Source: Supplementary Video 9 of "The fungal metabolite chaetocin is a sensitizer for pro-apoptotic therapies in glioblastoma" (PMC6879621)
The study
The authors treat human glioblastoma cell lines with chaetocin, a fungal metabolite that inhibits histone methyltransferases, alone or together with agents that promote apoptosis (TRAIL, FasL, and the BH3 mimetics ABT263 and WEHI-539), and follow cell viability.

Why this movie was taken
It is the control condition of a four-movie set (control, chaetocin 100 nM, ABT263 1 µM, and both together). ABT263 inhibits Bcl2 and BclXL. The control cells receive neither drug; whether they were given solvent is not stated for this movie. The cells are U87MG, grown in 6-well plates at 37 °C and 5% CO2. One field, greyscale transmitted light with no fluorescent marker, 10x air objective on an inverted microscope. One image every 5 min for 24 h (288 frames), starting right after the time of treatment. No clock or scale bar is printed in the frames.

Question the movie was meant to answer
How do U87MG cells look and behave over 24 h without either drug, including shape, movement, division and any death, as a baseline for the treated movies?

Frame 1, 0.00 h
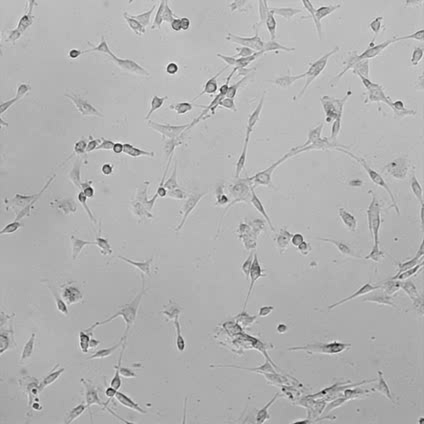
These are U87MG human glioblastoma cells, growing attached to plastic without the drugs. Each cell grips the substrate through adhesions and pushes out actin-driven protrusions, while microtubules and intermediate filaments support its long processes. Glioma cells in culture typically crawl by extending a leading process and then pulling the cell body and tail after it, and they round up to divide. Their survival depends partly on Bcl2 and BclXL, which restrain Bax and Bak from permeabilising mitochondria. ABT263 would remove that restraint and chaetocin would disturb histone methylation; here both systems are left alone, so the movie sets the background rate of movement, division and death.

At the start the culture is sparse and mostly well attached. Many cells are spindle-shaped or bipolar, others are flat and spread, and several link end to end in strands or gather in small clusters, leaving ample open substrate to migrate and divide into. A minority are round and compact, some in touching pairs. These could be in mitosis, just divided, loosely attached or dying, and one frame cannot separate them: re-spreading as two daughters would show division, whereas blebbing and lasting shrinkage would suggest death. A few dark, granular bodies are probably already unhealthy cells or debris, so some loss likely predates filming.

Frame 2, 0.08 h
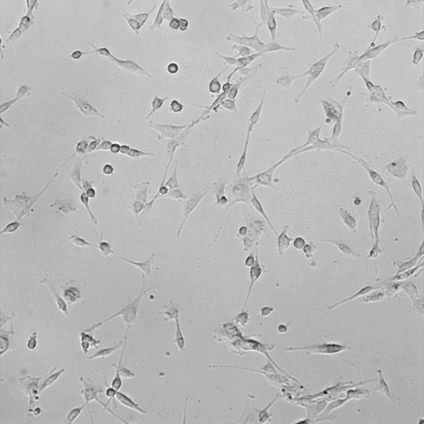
A few cells are reorganising their adhesions and cortex quickly, while the population as a whole stays attached and in place. Several have pulled in their edges: a spread cell beside the long central strand is now a compact sphere, a spindle cell near the lower left edge has shortened and darkened, and compact round bodies now stand out at the granular cluster and beside the spindle cell below it. Loss of adhesion with actomyosin contraction of the cortex would produce this. It could be mitotic rounding, but several cells rounding within one interval could also be a transient response to handling at the start of filming, or early death in a few.

The reverse also occurs. A blebby, rounded cell next to the touching pair has spread into an angular, pointed shape, so rounding and blebbing here can be reversible and do not by themselves mean death. The round cells and pairs seen at the start remain round, with no division resolved yet.

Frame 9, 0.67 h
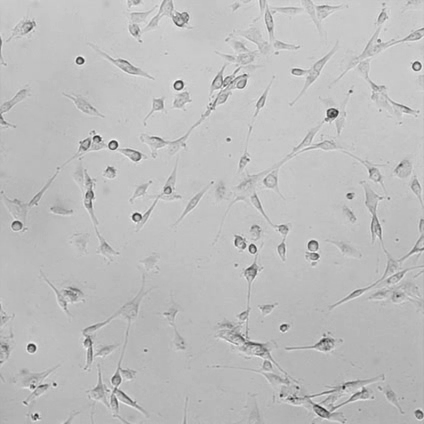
The cells keep remodelling adhesion and cortical tension in both directions, without visible loss of the attached population. Near the angular cell beside the central strand, a compact cell stays round for about 15 min, then flattens into a ruffled, spread form by 0.50 h. A second sphere, below the chain of cells, puts out short spikes and only partly re-spreads. Such recovery argues against death in these two; with no second daughter evident, shape change without division is the simpler reading.

Other cells round up: one shortens off its spindle neighbour, another leaves the small cluster below the strand, and a third does so at the left edge, all smooth spheres by 0.50 h. Loosened adhesions and cortical actomyosin could be preparing them for mitosis, but no cleavage is visible. One granular cell near the right-hand arc contracts into a dark ball, possibly dying.

Migration also continues: a cell at the strand's lower end withdraws its tail from the cluster below, probably by releasing rear adhesions under myosin tension.

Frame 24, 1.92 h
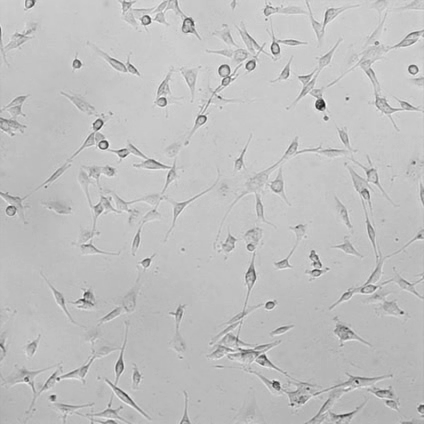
The culture is now giving its first reasonable evidence of division: beneath the central cluster, a smooth sphere that stayed single to 1.08 h is two touching bodies by 1.25 h, with its neighbour still separate and spreading. Cytokinesis, in which an actomyosin ring pinches the cell in two, is the best reading, and the lobed outline at 1.92 h probably shows daughters re-attaching. At the top of the strand another cell becomes a large sphere by 1.33 h and stays so, a mitotic candidate.

Rounding elsewhere has mixed outcomes. The cell that left the small cluster below the strand flattens from about 1.08 h and is spread by 1.33 h with no visible cleavage, so my suggestion of mitosis there now looks weaker. The cell that shortened off its spindle neighbour and the one at the left edge are still single, smooth spheres at 1.92 h, more than an hour after rounding, so both stay candidates.

Migration continues: two cells joined by a long process part by about 1.08 h, and the strand thins as cells move along it.

The dark ball by the right-hand arc never recovers, and a small fragment appears beside it, consistent with isolated death.

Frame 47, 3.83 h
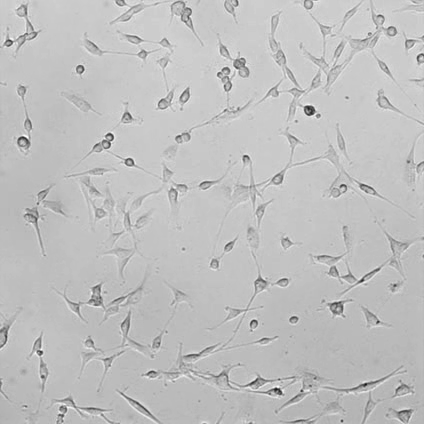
The mitotic candidate at the top of the strand now looks right. It stays a smooth sphere until 2.58 h, then elongates and is separate smaller bodies by 2.83 to 3.16 h, so it probably held its round mitotic shape for over an hour before cytokinesis. A second cell gives a clearer case: it travels down the strand as a spindle, rounds up by 2.83 h, and splits into two touching, similar-sized daughters by 3.50 h, still round at 3.83 h. Cortical tension and loosened adhesions would make room for the spindle before the actomyosin ring cuts the cell in two.

The left-edge candidate divides as well. It has been round since about 0.50 h, elongates at 2.58 h, is a row of blebs at 2.66 to 2.75 h and two touching bodies by 2.91 h, so vigorous cortical blebbing here accompanies cytokinesis rather than death.

Rounding remains ambiguous elsewhere. A sphere left of the strand re-spreads by 3.16 h without cleavage, while a spindle cell above the lower cluster rounds by 2.58 h and stays single.

Migration goes on: the lower cluster loosens into elongated cells, and spindle cells extend processes across the central flat cell. The dark ball and its fragment still do not recover, so obvious death remains isolated.

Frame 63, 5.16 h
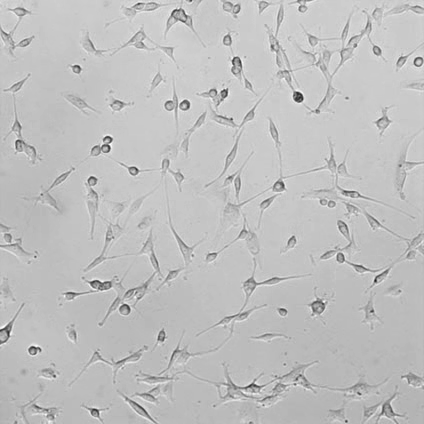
The first complete division cycle is now visible: the two daughters of the strand cell stay round and touching to 4.08 h, separate by about 4.50 h, and by 5.16 h are spindle cells pointing along the same line. Both daughters have therefore rebuilt adhesions and polarity and resumed crawling within about 1.5 h of the split, as expected of healthy cells after cytokinesis.

Another cell is probably following: a dark, rounded cell in the lower-left cluster becomes a dumbbell that is probably cleaving. A spindle above the old strand rounds by about 4.50 h and stays spherical, a mitotic candidate. A large round cell at the left edge stays single while the ruffled neighbour beside it flattens and spreads, and it begins to flatten itself by about 5.16 h, so nothing there shows division.

The spiked cell at lower right rounds, keeps thin attachments and begins to ruffle again without cleavage, so reversible contraction continues.

The dark ball moves, leaving its fragment behind, but a neighbouring migrating cell is probably dragging it; it still shows no recovery.

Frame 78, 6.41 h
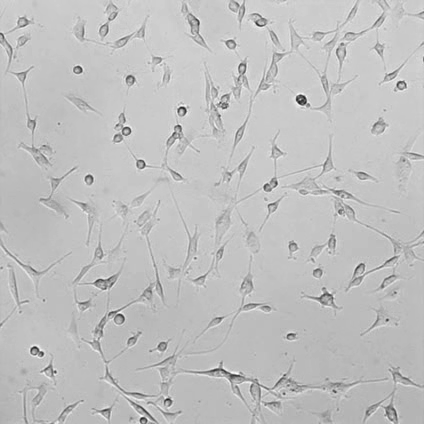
Division continues alongside migration. The clearest case is a cell on the process linking the central flat cell to the branched cell on its right: it rounds to a single sphere by about 5.58 h, is two bodies by 5.83 h and remains a similar-sized touching pair. Its attachments on either side persist through cleavage, so rounding probably frees the cell body while thin adhesive tethers hold it in place.

Two other divisions are probable. The trio of round cells left of centre becomes four bodies from about 6.00 h, one of which is now elongating. The lower of the two spheres flanking a spindle cell gives way to two small bodies at 6.00 h, although the spindle contracting against it could look the same. Its partner stays round with small surface projections, and a ruffled cell nearby rounds between 5.83 and 6.00 h; neither has divided.

The spiked cell at lower right has re-spread without cleavage. Elsewhere, spindle cells extend and link into chains at lower left. The dark ball remains unrecovered, with no clear new death.

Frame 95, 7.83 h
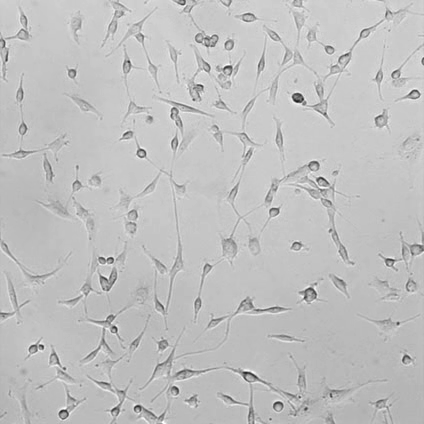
Division still ends in healthy daughters. The pair on the process beside the central flat cell flattens from 6.66 h and is elongated along that process by about 7.16 h, under 1.5 h after the split, so the tethers kept through mitosis probably guide re-spreading. At lower left, a smooth sphere is two small bodies by 6.66 h, and above it a spindle cell rounds, stays single to 7.33 h and is a matched pair by 7.58 h.

Rounding without division also continues. The blebby partner sphere near the top of the old strand puts out protrusions by 6.91 h and becomes one long spindle cell, and the spiked cell at lower right contracts again, then partly re-spreads. A clump at the top edge rounds into several bodies; division or collective contraction could explain it.

One sphere from the trio holds its place to 7.49 h, is suddenly pale and displaced at 7.58 h, then drifts and looks small and blurred by 7.83 h: probably detaching, possibly dying. The dark ball is still unrecovered.

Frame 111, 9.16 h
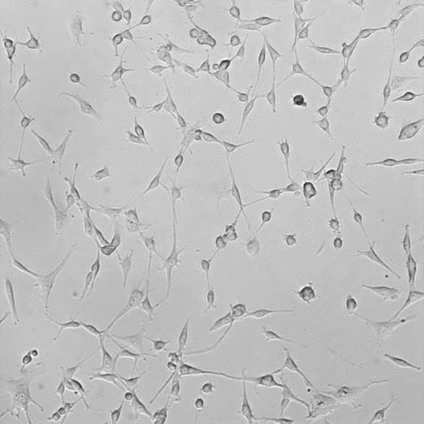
The culture keeps cycling. The ruffled cell below the central strand rounds to a large smooth sphere by 8.49 h, stays so to 8.91 h, and is replaced by smaller bodies at 9.16 h. A sphere on the long branched cell lower down likewise becomes two small bodies by 9.16 h. Both probably divided, although crowding neighbours blur the daughter count. The isolated sphere near the bottom is probably a touching pair by 8.08 h.

A long bipolar cell shortens from 8.24 h, keeps a trailing process to 8.91 h, then is a smooth sphere: it gives up adhesions over about an hour and is a new mitotic candidate. Other rounding looks different. A spindle cell at lower right rounds by 8.49 h and tapers again undivided, while a flat cell in the right-hand cluster contracts into a lobed, blebbing body, relaxes, and contracts again; its fate is open.

The drifting pale sphere has gone, supporting detachment. The dark ball stays put once its neighbour crawls away, which fits passive dragging earlier.

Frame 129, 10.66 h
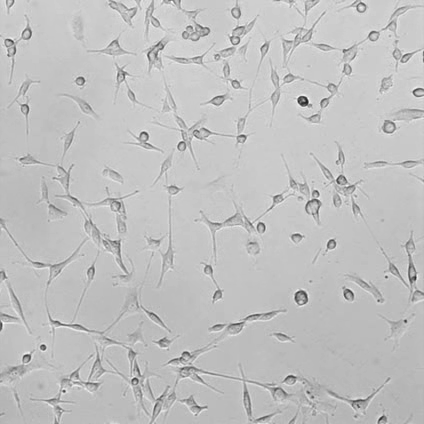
The cells keep alternating between contraction and spreading, and rounding remains a weak predictor of division. The clearest reversal is the isolated smooth sphere right of the central strand: it blebs from about 9.91 h, then spreads into an undivided spindle by 10.66 h, so it probably rebuilt adhesions without entering mitosis. The open case in the right-hand cluster elongates to 9.66 h, contracts again and is a sphere with a short tail by 10.66 h. Repeated cycles suggest fluctuating actomyosin tension rather than one-way death.

The bodies left by the ruffled cell below the central strand flatten into broad, pointed cells by 10.41 h, probably daughters re-attaching, which strengthens that division. A cell left of the strand stays a single sphere on its spindle neighbour from 9.66 h, a new mitotic candidate. The clump near the top becomes several round bodies, by division or collective rounding.

At lower right, one flat cell looks thinner and more granular, its fate unclear. The dark ball is unchanged.

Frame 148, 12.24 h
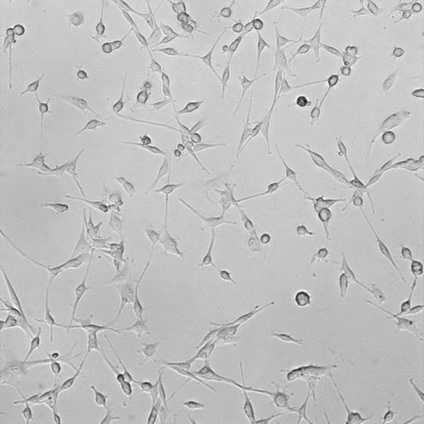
The control cells complete further fast divisions, more evidence of intact cycling and adhesion. The round cell beside the flat spindle at lower right is a single sphere at 10.91 h, two touching bodies by 11.16 h, and spread, pointed cells by 11.74 h. Cytokinesis is therefore followed by rebuilding of adhesions and polarity within about 40 min, quicker than the pairs followed earlier. The sphere against the old strand's branching cells is likewise two small bodies by 11.74 h, probably daughters.

Near the bottom, a sphere on the edge of a thin granular sheet stays single to 11.41 h and is two touching, blebbing bodies by 11.58 h. These merge with the sheet, which gathers into a thick, ruffled band by 12.24 h; daughters re-attaching, together with active contraction of the sheet, fit better than disintegration.

The candidate resting on its spindle neighbour stays single to 12.07 h, then turns dark and blebby. Cortical blebbing could precede re-spreading or death, so mitosis there looks less likely. At the right edge, a spindle cell rounds by about 11.49 h while keeping its tethers, a new candidate; the tailed sphere in the right-hand cluster remains undivided. The dark ball is unchanged.

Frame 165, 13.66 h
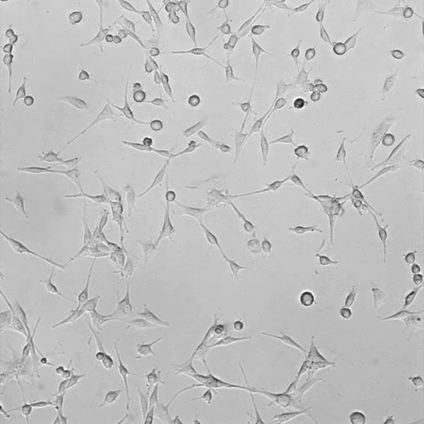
The control cells complete further divisions, and two open cases now lean toward mitosis. The right-edge candidate stays single to about 12.99 h and is two stacked bodies by 13.16 h, its neighbours still attached. The tailed sphere in the right-hand cluster becomes a lobed, blebby group by 12.74 h that later settles as compact bodies among its neighbours. Cortical blebbing is common around cytokinesis, so division is probable, though crowding hides the daughter count. A spindle cell right of the old strand gives up its processes from 12.49 h and is a smooth sphere by 13.66 h, a new candidate.

Contraction can also spread through linked cells: near the dark ball, a tethered chain collapses into a cluster of round bodies between 13.16 and 13.66 h, probably by actomyosin pulling once adhesions slip. The ruffled band near the bottom reopens into spread, angular cells, confirming reversible contraction. The blebby cell on its spindle neighbour stays dark and compact, possibly dying; the dark ball is unchanged.

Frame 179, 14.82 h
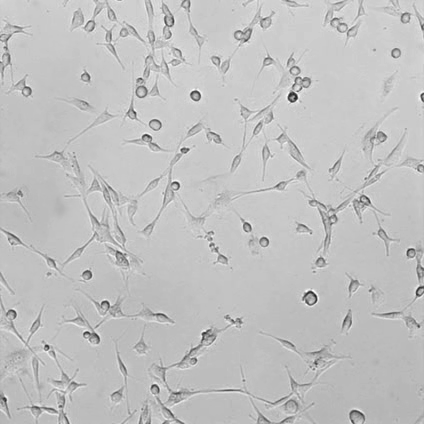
Two rounded cells start vigorous cortical blebbing that could pass for death but more probably accompanies division. The upper cell of a linked pair below the central flat cell is a smooth sphere to 14.66 h and a beaded row of bodies at 14.82 h. The small sphere at the tip of the contracting lower chain is smooth to 14.74 h, then an irregular cluster of blebs at 14.82 h. Both held a smooth single sphere for over half an hour, and the left-edge cell blebbed in the same way as it split. In other cells, polar blebs release pressure as the ring constricts [PMC6933522]. Apoptotic fragmentation is not excluded until the bodies settle.

Elsewhere, contraction remains reversible: a blebby round cell right of centre re-spreads from 13.82 h and is a long, undivided spindle by 14.82 h. Near the upper right edge, a large sphere becomes lobed by 14.24 h and two touching bodies by 14.82 h, a probable division.

The candidate right of the old strand stays single for the whole interval, and a spindle above the lower-left cells rounds by 14.66 h, a new candidate. The right-hand cluster tightens into a cord, probably under shared actomyosin tension. The dark ball is unchanged.

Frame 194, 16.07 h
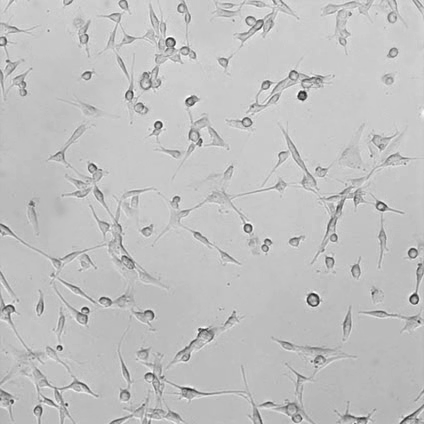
The two blebbing cells settle as paired bodies and then spread, so division with polar blebbing fits them better than apoptosis. The beaded row below the central flat cell is two touching bodies by 15.07 h and an elongated pair, still linked to its neighbour, by 15.49 h. The cluster at the tip of the lower chain shows two compact bodies at about 15.41 h and is a pointed, spread form by 16.07 h, in which daughters cannot be told apart. The round trio beside the dark ball likewise re-spreads from about 15.24 h into an elongated group.

Division continues. A sphere against the old strand is single to 14.82 h, blebs at 14.91 h and is a small pair by 15.24 h. The sphere beside the pale granular body, below the central flat cell, stays single to 15.49 h and is a small touching pair by 16.07 h; a large sphere left of the old strand is also two bodies by then, probably daughters. The isolated sphere to its right elongates from 15.66 h, but puts out a ruffled protrusion without clear cleavage.

The old strand parts between 15.24 and 15.49 h, and a rounded cell remains on its upper part, probably through adhesion release and recoil. The dark ball is unrecovered.

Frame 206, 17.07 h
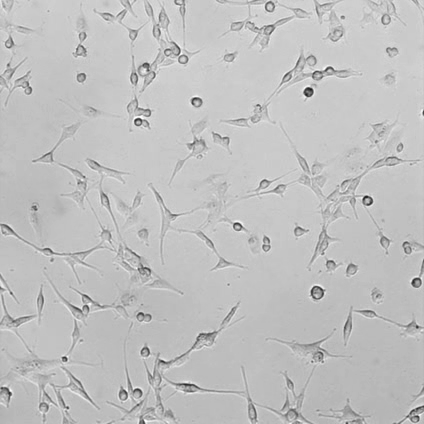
The control cells keep dividing, and rounding still has different outcomes. At lower left, a sphere beside a spindle cell stays single to about 16.74 h, is ruffled at 16.90 h and is two similar-sized touching bodies by 17.07 h, so cytokinesis with a burst of cortical blebbing fits well. The isolated sphere near the upper right edge also becomes lobed at 16.66 to 16.90 h, but no pair is clear, so blebbing alone is possible.

Two cells are mitotic candidates. The isolated sphere that put out a ruffle, now tethered above the central group, smooths by 16.41 h and loses its tether by about 16.74 h; a spindle at right rounds up as well. Neither has cleaved. The sphere beside the spindle left of the dark ball holds its shape until 16.74 h, then turns blebby within 10 min: division or re-spreading could follow.

Migration reorients cells too: a spindle right of the central flat cell swings alongside its neighbour, while the flat cell thins, probably by further spreading. The dark ball remains unrecovered.

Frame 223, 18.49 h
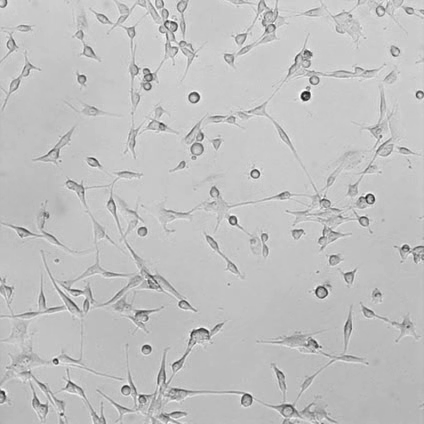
The control cells complete a clearer division and continue to contract and re-spread. The blebby body left of the dark ball is a touching pair by 17.32 h, stays paired to 17.99 h, and becomes elongated cells by 18.24 to 18.49 h, so cytokinesis followed by new adhesions fits best. The lower-left pair also spreads by 18.49 h, and the stacked pair below the central flat cell draws out into a chain. The lobed cell near the upper right edge is now one pointed body, which favours blebbing without division.

A ruffled cell above the central flat cell collapses by 17.32 h into a large, smooth sphere bearing smaller bodies and holds that form to 18.49 h. Mitotic rounding is plausible; early death is not excluded. Two spindles, one above the central flat cell and one near the bottom, round by about 17.57 h and stay single: new candidates. The untethered sphere has not cleaved after about two hours, leaving mitosis uncertain. The ruffled band contracts again; the dark ball remains unrecovered.

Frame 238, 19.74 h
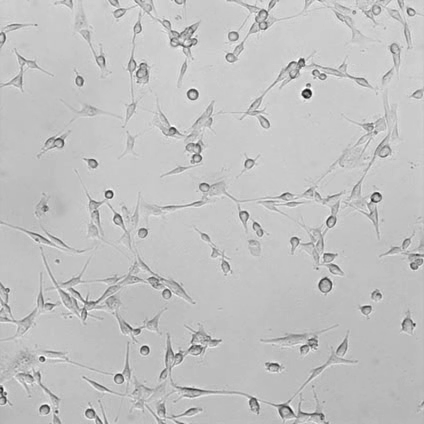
The control cells are still releasing adhesions and dividing. The long spindle bridging the upper arc and the central cluster holds both ends until about 19.15 h, loses its lower grip by 19.32 h and is a short oval against the arc by 19.74 h. Stable tension followed by fast recoil suggests that its adhesions failed under actomyosin pull.

The sphere beneath the arc, near the dark ball, stays single to 18.90 h, is two blebbing groups by 19.07 h and two small touching bodies by 19.49 h, so division is probable. The large pale sphere above the central flat cell also blebs, by 19.32 h, then settles as several compact bodies; division now looks plausible, but fragmentation is not excluded.

The spindle that rounded above the central flat cell by about 17.57 h grows processes from 18.65 h without cleaving, so my suggestion of mitosis there now looks wrong. The untethered sphere farther from that flat cell stays smooth and single, now round for over three hours. The ruffled band reopens again. A sphere beside the central flat cell is a new candidate, and the large one at lower right remains single. The dark ball is unrecovered.

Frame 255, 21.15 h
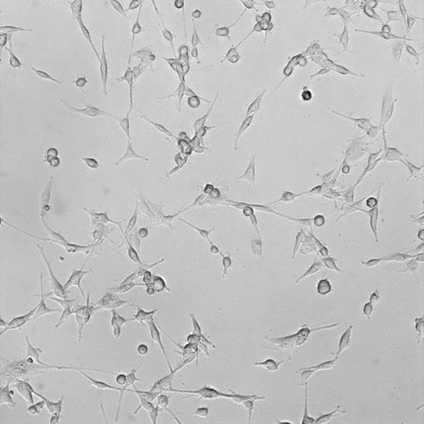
The control cells continue to divide and re-spread, and tension also collapses part of a linked chain. The sphere beside the central flat cell stays single to 20.40 h and is two bodies by 20.57 h, so cytokinesis is likely; one body then turns dark and blebby from 20.74 h while the other stays pale and smooth, so the daughters may not fare alike. The small bodies beneath the upper arc merge into a sheet of spreading cells, which fits daughters re-attaching.

Below left of centre, a sphere becomes a blebby group by 20.65 h while the adjacent spindle gives up its outer end, rounds by 20.90 h and is drawn against that group. The sphere may have divided; the spindle probably lost adhesion and was pulled in by its remaining links.

Recovery elsewhere is plain: the cell that grew processes above the central flat cell becomes thin and triangular, confirming re-spreading, and a small sphere at left is an undivided spindle by 20.49 h. The untethered sphere stays single, nearly five hours after it smoothed, and the large lower-right sphere still has not cleaved, so ordinary mitosis is less certain in both. The dark ball is unrecovered.

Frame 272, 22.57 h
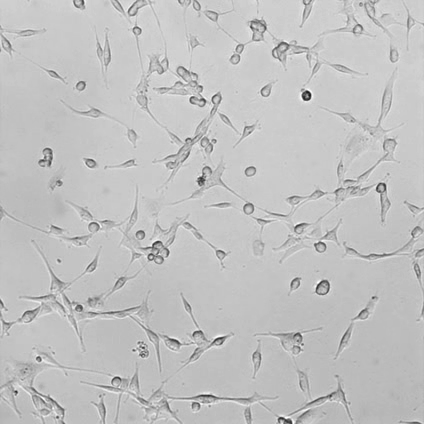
The control culture now shows its clearest probable death during filming, in one of two bodies from a recent division. Of the pair on the central flat cell, the dark, blebby one turns granular from about 21.65 h and does not re-spread, while the other stays smooth, so one daughter probably dies as the other survives.

The untethered sphere finally divides: it is smooth to 21.24 h, blebs at 21.32 h, and is a similar-sized touching pair by about 21.82 h, still together at 22.57 h. It stayed round for almost five hours, against about one and a half for the cell at the top of the early strand, which suggests delayed mitosis of unknown cause. The nearby clump stretches into an aligned strand as cells re-attach and elongate.

Below left of centre, an isolated sphere, round for about four hours, is intact at 22.07 h, then breaks into a frothy cluster of small vesicles by 22.32 h and stays so to 22.57 h. Apoptosis is possible, but earlier rounded cells blebbed as strongly around division, so its fate is open.

The thin triangular cell rounds again by 21.40 h and stays single. Two linked spindles part after 22.07 h and the upper shortens. The large lower-right sphere and the dark ball are unchanged.

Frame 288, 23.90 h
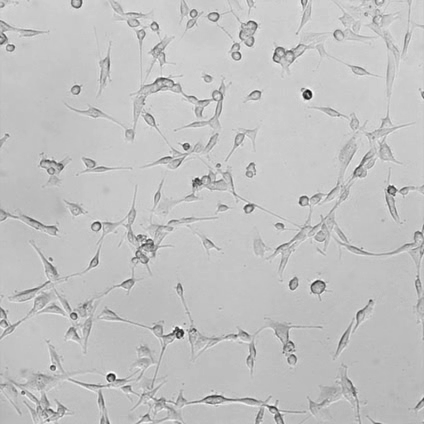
The control cells end the 24 h still dividing and re-spreading, with only isolated probable deaths. The frothy cluster below left of centre gathers into compact clumps by 22.98 h, pales, and gives way to a spread, ruffled cell from about 23.48 h, so apoptosis there is unlikely. Intense cortical blebbing, perhaps around cytokinesis, fits better, although a second daughter is not clear.

The isolated sphere right of the central flat cell stays single to 23.23 h, blebs by 23.48 h and is two small touching bodies by 23.90 h, a probable division. Other spheres loosen undivided: the one on the flat cell's process elongates along it from 23.65 h, and the large lower-right sphere, round for over 13 h, sprouts thin protrusions, weakening the case for ordinary mitosis. The crowded round cells left of centre also extend new pointed processes.

A cell in the chain below centre contracts by 22.82 h and remains a dark, lobed mass, possibly dying. The granular body on the flat cell and the original dark ball never recover.

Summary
U87MG cells balance substrate adhesion against actomyosin contraction. They crawl by extending processes and releasing their rears, and they round up to divide. The sparse spindle-shaped, flat and clustered cells at 0.00 h stayed mostly attached and kept exchanging neighbours; by 23.90 h many were joined in strands and clusters. The area covered by cells grew by roughly a third, mostly in the first 11 h, through division, spreading or both. Probable divisions recurred throughout. In the clearest case, a strand cell rounded by 2.83 h, was two bodies by 3.50 h and gave two spindle-shaped daughters by 5.16 h. Another pair, split by 11.16 h, had spread by 11.74 h.

Many other cells rounded or blebbed and then re-spread undivided, and linked chains sometimes collapsed under tension (13.16 to 13.66 h). What looked like fragmentation at 14.82 h resolved into paired bodies and spread cells, so it was probably blebbing at cytokinesis; the frothy cluster of 22.32 h was also followed by a spread cell. Few cells failed to recover: one dark ball from 0.67 h onward, one of two bodies formed on the central flat cell at 20.57 h, and a late dark mass in the chain below centre. Intact Bcl2 and BclXL function would fit this survival, but the movie does not test it.

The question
The movie answers it partly. It clearly shows the baseline without either drug for shape and movement: mixed spindle-shaped, spread and round cells that migrate, form and break strands, and remain largely attached (0.00, 5.16, 12.24, 17.07 and 23.90 h). Division is well supported by sphere-to-pair sequences, best at 2.83 to 5.16 h and 10.91 to 11.74 h, with late probable examples at 17.07, 21.82 and 23.90 h. Obvious death is isolated, with no wave of loss. Exact rates stay unknown: chromosomes and caspase activity are unlabelled, crowding hides daughters, cells cross the field edge, and floating cells are lost. The comparison with drugs needs the other movies and a matched solvent control.

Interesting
1. Vigorous blebbing often ends in two bodies (2.66 to 2.91 h, 14.82 to 15.49 h, 18.90 to 19.49 h) or in re-spreading, so shape alone would overcount death. In other cells, polar blebs release pressure as the cytokinetic ring constricts [PMC6933522]. I am confident of the sequences, except in crowded clusters, but not of the mechanism. Caspase-3 and RhoA reporters with ROCK inhibition would test it.

2. Rounding can last for hours. One sphere stayed smooth from 16.41 to 21.24 h and then divided, and one at lower right stayed round from about 10.3 h to the end, sprouting protrusions. The first was probably a delayed mitosis; the second could be mitotic arrest with slippage, polyploid, or simply poorly adherent. Confidence is high for the rounding and low for the cause. In other cancer lines arrested by spindle drugs, BclXL inhibition turns slippage into death [PMC9520339], so such cells may be the ones most exposed to ABT263. H2B-fluorescent-protein and FUCCI imaging with ABT263 would test this.

3. The pair that split by 5.83 h kept its tethers and elongated along the same process by 7.16 h; the strand-cell daughters also aligned. Adhesive memory may orient daughters. Confidence is low to moderate, from few cases. Labelling integrins and cutting the tethers by laser, or using micropatterned substrates, would test it.

